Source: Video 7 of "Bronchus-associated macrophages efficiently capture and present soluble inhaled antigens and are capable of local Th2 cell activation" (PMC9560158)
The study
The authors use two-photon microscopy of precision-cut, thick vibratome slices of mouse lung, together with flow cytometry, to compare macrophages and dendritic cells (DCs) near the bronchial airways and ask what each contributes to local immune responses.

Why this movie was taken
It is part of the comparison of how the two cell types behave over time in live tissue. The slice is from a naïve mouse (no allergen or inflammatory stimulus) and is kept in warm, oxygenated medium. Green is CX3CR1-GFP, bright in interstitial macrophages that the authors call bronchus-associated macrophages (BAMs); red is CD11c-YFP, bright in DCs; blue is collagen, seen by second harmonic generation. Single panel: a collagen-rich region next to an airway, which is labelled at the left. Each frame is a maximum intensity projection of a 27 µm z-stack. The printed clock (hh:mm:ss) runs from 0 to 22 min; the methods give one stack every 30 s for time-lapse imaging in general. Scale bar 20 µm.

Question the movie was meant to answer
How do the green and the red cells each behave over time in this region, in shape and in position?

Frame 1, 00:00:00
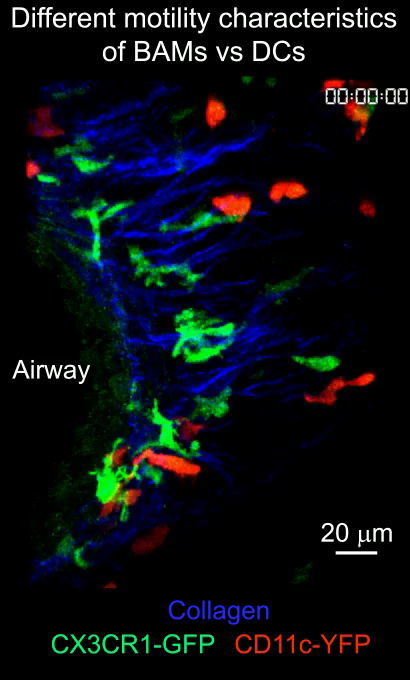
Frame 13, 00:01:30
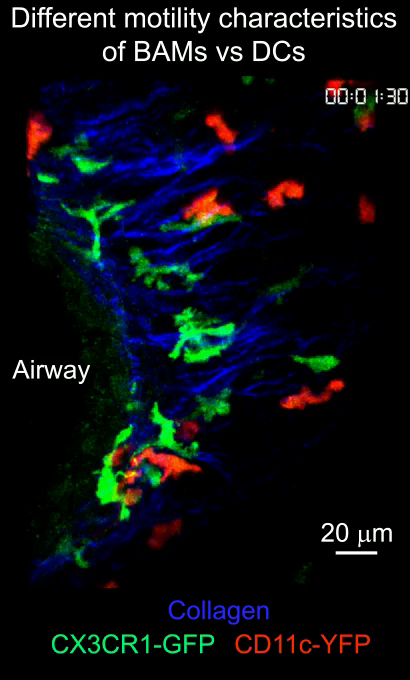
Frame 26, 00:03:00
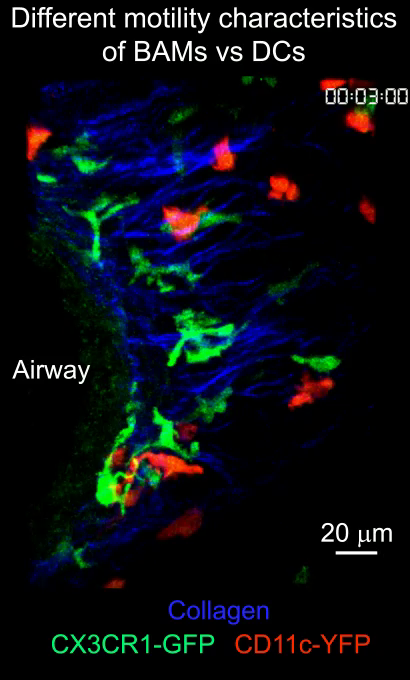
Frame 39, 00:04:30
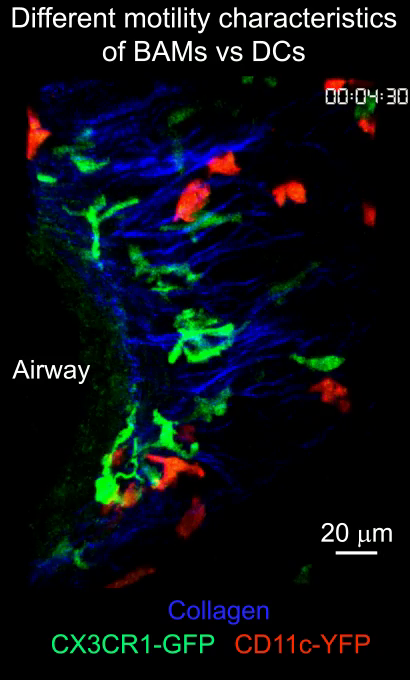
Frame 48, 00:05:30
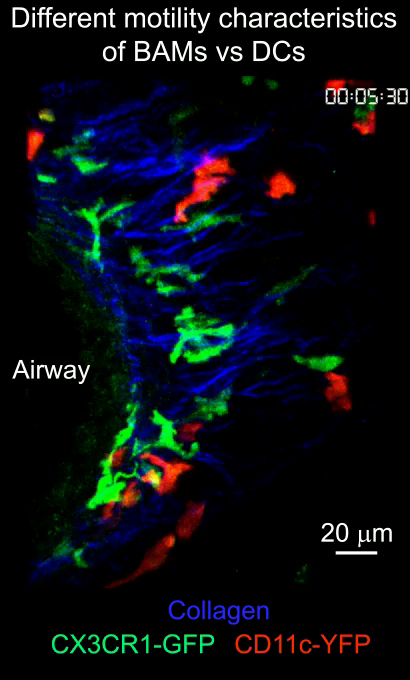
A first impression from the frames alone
A DC makes a round trip of about 15 minutes and leaves near where it entered; a second DC then occupies the same corridor. Seen: DC signal sits at the lower border from the start. A DC lengthens in from there at about 4:30, travels outward past the dim DC, reverses near 12:30 and runs back to leave at almost the same border position by about 19:00-19:30. From about 19:30 to 22:00 another dim DC lies in and moves down the same strip. The notes describe the legs separately but not the loop or the shared exit. Inference: the border may mark a preferred gap, a vessel or lymphatic margin, or a soft plane between collagen layers, so DC movement may be less random than 'no shared heading' implies. With two cells, chance is a real alternative.

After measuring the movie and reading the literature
One lung dendritic cell retraces its own path
In a live slice of normal mouse lung, one of seven dendritic cells followed crawled about 90 µm out along the edge of the airway's collagen, turned round and came back along almost the same line, leaving the view where it had come in; two dimmer cells moved mostly beside that line.

One of seven dendritic cells followed in this movie went a long way out and came back; no track did so in the two other movies that could be tested (0 of 23). No 3D tracks and no vessel, lymphatic or nerve label exist here, so what guided it, or whether anything did, is untested.

The round trip itself is real. The movie has 45 distinct time points and hardly any drift. A red tip waits at the lower border for about four minutes, the cell stretches in, reaches 90 µm at 12:30, and is back at the same stretch of border by 18:00-20:00, after about 202 µm of path. It touches a dimmer DC on the way, but size and colour ratio before and after contact make a swap unlikely.

The first reader did not measure how closely it retraced. Over the lower ~57 µm the return lies on average 0.9 µm from the outbound line, with 85% footprint overlap. On this lane the cell is elongated and moves at 17-20 µm/min; farther out it is mostly lobed, about half as fast, and its return runs 4-12 µm off its outbound path. The lane runs just outside the peribronchial collagen. Free random walks seldom return so close, but a random walker confined to a line would, so the reversal itself needs no cause. A second DC shuttles along a narrow line over a shorter range, with looser retracing. I infer a guide for this one cell, at about 0.5, with another 0.1 for a lymphatic lumen.

The shared corridor and exit are weaker. The late dim DC emerges beneath the orange cluster cell, starts 8-9 µm from the lane, drifts toward it and never leaves. An earlier dim DC ran 4-6 µm to the side. Overlaps are 30% and 25%, in a projection that hides depth. Only one of these three cells used the border exit.

The passages and the two figures opened in the source, including Figure 8 where motility is plotted, do not report it. Back-and-forth movement is known for lung monocytes (PMC4521583), and semi-directed crawling for DCs in skin lymphatics. What is left is a single close retrace by a DC near the airway. It shows that displacement alone can make a long trip look like staying still.

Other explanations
1. Chance reversal of a persistent DC without a special guide (about 0.35). For: one cell of seven, selected afterwards; no repeat in 23 tracks; the outer part is not retraced. Against: the closeness of the lower retrace.

2. Two different cells, one entering and one leaving (about 0.05). For: contact with the dim DC. Against: signal followed every 30 s, with colour ratio and size kept before and after.

3. The lane is a lymphatic lumen (about 0.1, in addition to the 0.5). For: DCs crawl with little net direction in skin lymphatic capillaries (PMC8161367); in Video 8, one DC extends into, withdraws from and re-enters a labelled lymphatic (by eye, after LPS). Against: this DC leaves the lane for open tissue and returns, while in inflamed skin T cells but not DCs were reported to exit capillaries (PMC6440485). Unlabelled, so untested.

4. The guide is a blood-vessel edge, nerve or soft plane: these cannot be separated. Collagen-rich regions surround vessels; none is visible here.

5. Drift or repeated footage: excluded.

6. A common exit: not supported; 1 of 3 cells used it.

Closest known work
Nearest opened: PMC4521583 (passages). Explanted lung; motile ECFP+ monocytes go 'backwards and forwards between the alveoli', patrolling cells at 10 ± 4.6 µm/min. Same: back-and-forth motion at similar speed in mouse lung. Differs: monocytes, alveoli and vessels, no retrace measured. What is left as new: one CD11c-YFP-bright cell retracing ~57 µm within about 1 µm beside peribronchial collagen.

PMC3458805 (passages): two-photon tracks of CD11c-EYFP DCs in airway slices with collagen; mean velocities only in the passages read. Its track figure was not viewed, so similar loops there cannot be excluded.

PMC8161367 and PMC6440485 (passages): DCs patrol inside skin lymphatic capillaries, semi-directed. Differs: in a vessel, in skin.

PMC11837973 (passages): leukocytes in lung lymphatics and cuffs after LPS; flow and exodus.

PMC2583051 (search opening only): resting dermal DCs crawl continuously. PMC7237890 (search opening only): T cells follow perivascular paths in spleen, one way.

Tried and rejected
Spliced or repeated footage and drift: rejected. Identity swap at contact: unlikely by colour ratio. One shared lane for three cells: rejected in its strict form; overlaps 25% and 30%. Shared exit: rejected, 1 of 3 cells. Visible vessel under the lane: none in the amplified mean images. Repeat in Videos 4 and 8: 0 of 23 tracks, with a tracker that often breaks tracks.

